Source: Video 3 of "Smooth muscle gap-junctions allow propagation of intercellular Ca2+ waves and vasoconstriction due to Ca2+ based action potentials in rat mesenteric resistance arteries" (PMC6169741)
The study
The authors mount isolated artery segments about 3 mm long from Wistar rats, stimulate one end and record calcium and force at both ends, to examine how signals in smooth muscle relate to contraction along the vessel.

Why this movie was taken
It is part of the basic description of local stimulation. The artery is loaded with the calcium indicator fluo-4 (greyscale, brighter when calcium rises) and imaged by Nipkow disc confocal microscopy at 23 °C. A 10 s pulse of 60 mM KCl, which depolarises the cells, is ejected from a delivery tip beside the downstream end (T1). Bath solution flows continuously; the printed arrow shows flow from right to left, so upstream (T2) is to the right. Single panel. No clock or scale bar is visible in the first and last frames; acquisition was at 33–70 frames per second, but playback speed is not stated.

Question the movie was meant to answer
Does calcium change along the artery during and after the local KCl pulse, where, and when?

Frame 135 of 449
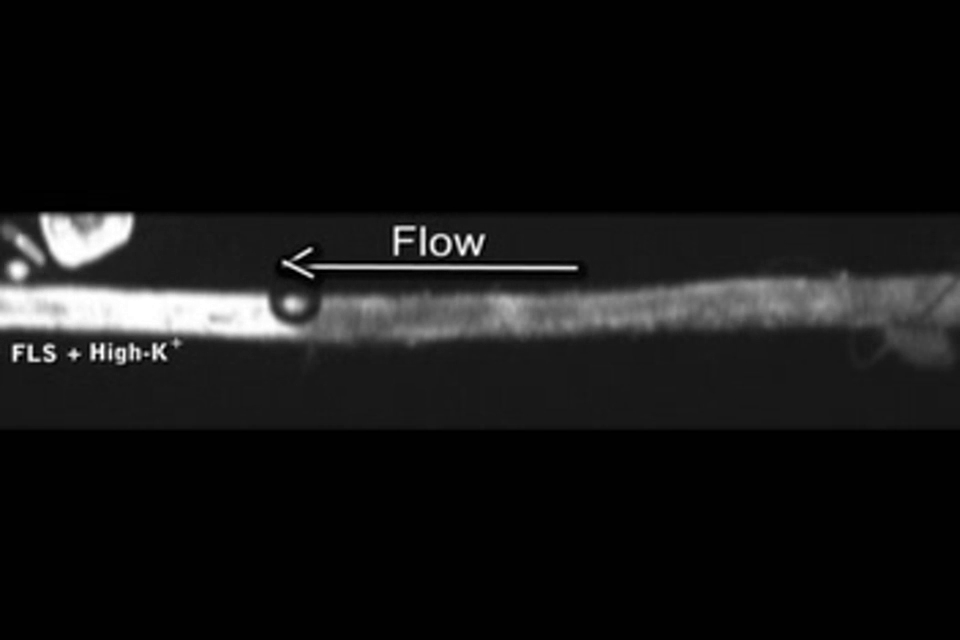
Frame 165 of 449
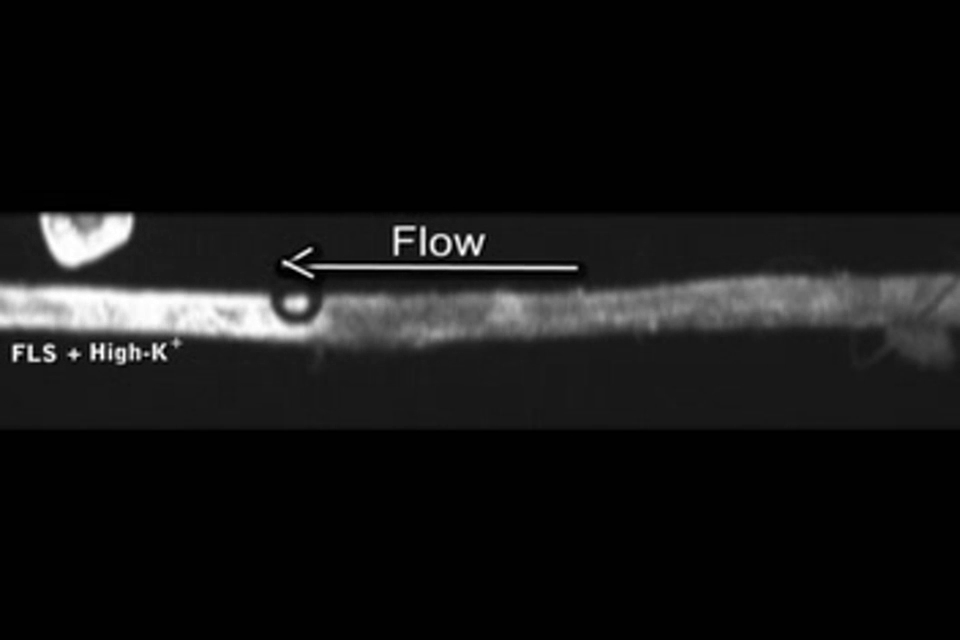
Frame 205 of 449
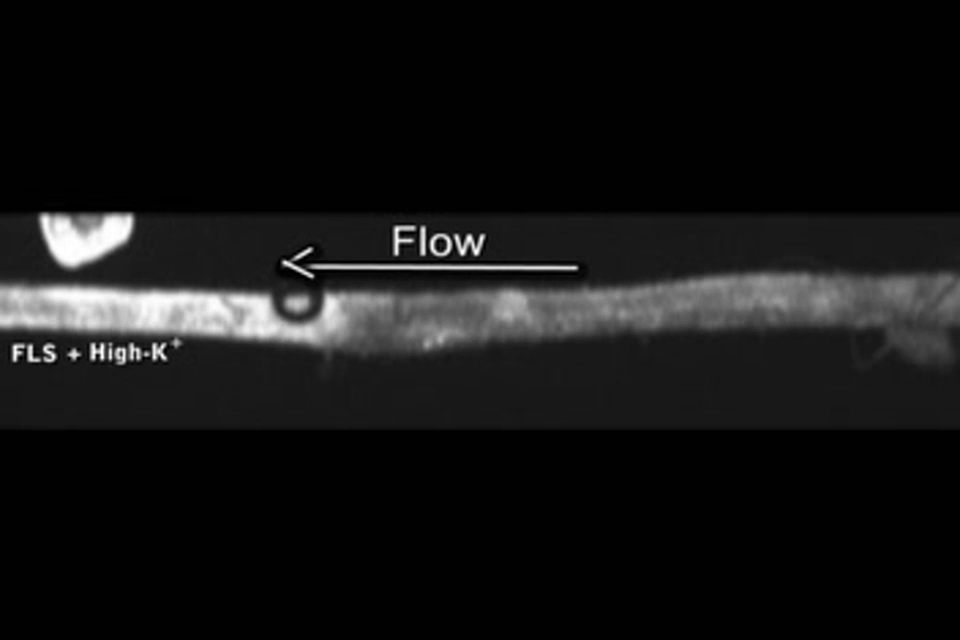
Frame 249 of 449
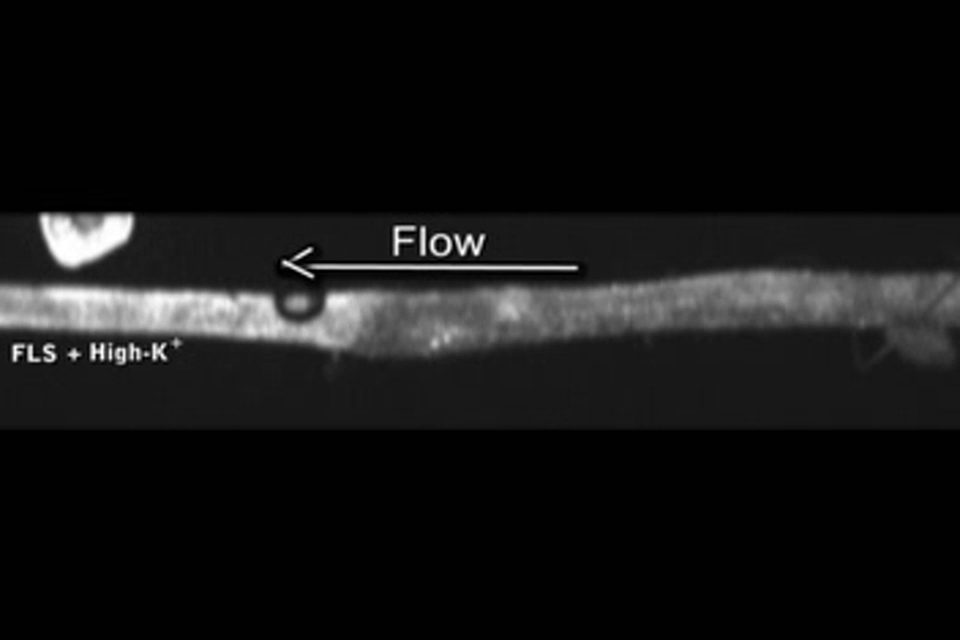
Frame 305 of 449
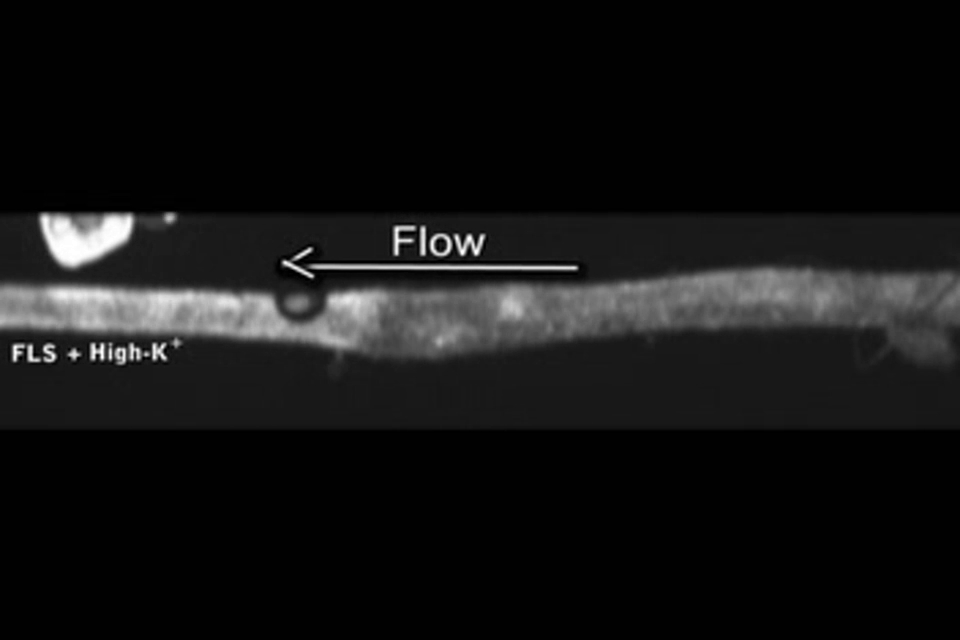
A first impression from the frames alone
Front keeps recruiting muscle, and sharpens, while T1 calcium falls and beads are scarce. Seen: the fluo-4 edge moves further than the attached fibre, wall just ahead of the fibre brightens, and the front becomes rounder and sharper around frame 249 while wall near the tip fades. Inference: simple dilution of a residual K+ cloud should blur the edge, so late sharpening fits a steep activation threshold, local electrical coupling or release from stores. Stretch of wall at the bulge margin could also open mechanosensitive channels, although the widest wall does not brighten strongly, which argues against stretch alone. Compression and piling up of active wall against quiet wall could also sharpen the edge, and a resting bright patch sliding upstream may contribute on the near side.

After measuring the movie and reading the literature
Potassium-evoked calcium edge stops, then steepens in places
When potassium was puffed on one end of a small artery, in two of two recordings the calcium-active zone spread a little further along the muscle than sliding of the wall can explain, then its edge mostly stayed with the same piece of wall, and in three of six wall strips it became steeper while calcium at the puffed end fell; the cause was not tested.

What cannot be said comes first: K+ was not imaged and no blocker was used in this condition, so no movie here tests why the calcium edge behaves as it does. Two recordings of the 10 s KCl response exist (Movie 2, shown here, and Movie 3), and every claim below is limited to those two arteries.

The first reader saw the edge keep recruiting muscle, and sharpen, while the puffed end faded. The fading is real in 2 of 2 movies, is plotted in Fig. 2C, and is expected, since calcium in mouse aorta also declines while high K+ is held. Few beads does not mean no K+: beads appear even after the label ends.

'Keeps recruiting' has to be narrowed. The wall slides about 35 pixels upstream. In wall coordinates the main-movie front gains only about 20-30 pixels, roughly 0.1 mm, and has mostly stopped by frame 205; afterwards middle and bottom are simply carried, while the top creeps 10 pixels more. Movie 3 also stops early in middle and bottom. Recruitment itself is not a sliding artefact: at frame 249, 16 of 24 samples near the edge exceed by 15% any resting wall that could have slid there, against 0 of 51 upstream. Movie 3 agrees, though its controls are less clean, reaching 1.31.

Sharpening is patchy. At a fixed place in the wall the edge steepens in 3 of 6 strips: Movie 3 middle and bottom, and main middle. It does not in Movie 3 top or main bottom, and main top is uninformative beside the round body. My earlier statement that Movie 3 showed no sharpening was wrong. In Movie 3 the steepening runs past label-off, because muscle behind the edge is still gaining calcium while muscle just ahead stays near rest.

The ordinary account I favour, at about 65%, is slow K+ spread with a steep activation threshold, plus sliding. Diffusion alone reaches far enough but would be too broad, so the reader was right to doubt simple dilution. Caffeine gives a distinct edge too (one still), so electrical spread is not required. A flow boundary fixed in space fits poorly, because the front goes with the wall. Compression of 4-9% is too small, and the wall ahead dims rather than brightens. Weak local coupling remains possible. The late upstream rise is in the paper; the wall-fixed stop and the patchy steepening are the additions, small in number and of uncertain cause.

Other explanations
1. Short-range electrical coupling adding to the extra spread (about 15%). For: coupled muscle; front stays with particular wall rather than with a place in the bath; continued filling after label-off. Against: passive coupling should give a graded tail; the paper's conducted waves need TEA plus BayK and run at about 2.6 mm/s. Not tested: no blocker in this condition.
2. Sliding, resting texture and registration error as the main cause of the late change (about 12%). For: all mid/bottom lab-frame advance after frame 205 is carriage; main top narrows onto a resting step; F/F0 near strong texture is sensitive to tracking error; Movie 3 controls reach 1.31. Against: 16/24 near samples against 0/51 far at frame 249; in Movie 3 mid/bottom the raw step reverses sign from -9/-15 to +62/+49.
3. A jet/counterflow boundary fixed in space (about 4% as main cause). For: caffeine gives a distinct edge at a similar place (one still, by eye). Against: the front moves with the wall.
4. Store release (about 2%). Against: 50 mM K+ contractions in mouse aorta were unaffected by ryanodine (other vessel). Not tested here.
5. Stretch-opened channels (about 2%). Against: the wall ahead dims (F/F0 0.55-0.8 at wall x=360-370 in top/mid). Not tested here.
Piling up of active wall: measured shortening is only 4-9%, too small alone.
Percentages are judgement.

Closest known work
PMC6169741 (source, opened) is nearest: same recordings; Fig. 2C already shows the later rise upstream while T1 falls. Left as new: the front's early stop in wall coordinates and steepening at that place in 3 of 6 strips. PMC3499395 (opened): mouse aorta, calcium peaks and declines while high K+ is held; no spatial information. PMC7431600 (connexins and conducted constriction in afferent arterioles) and PMC5215486 (conducted dilatation to ATP and K+): search listings only, not opened. Six searches found no wall-fixed measurement of a local KCl calcium edge; this is a limited search of open papers.

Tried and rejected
My first version said Movie 3 gives no evidence of sharpening; that rested on lab-frame sigmoid fits and was wrong: in wall coordinates 2 of its 3 bands steepen. Round body as wall reference: rejected, moves 6 px against about 30. Large-window tracking: replaced by locally normalised tracking with backward check. Bright patch at x about 507 stays while texture slides past, so it is no wall marker. Sigmoid fits that hit bounds or failed (main top after 197, main mid 197-229 in wall coordinates, Movie 3) were replaced by a fit-free 12-px drop. The sudden width fall in Movie 3 mid (67 to 15 px, frames 52-55) is partly the fit switching from gradient to step. Repeated frames: none found.

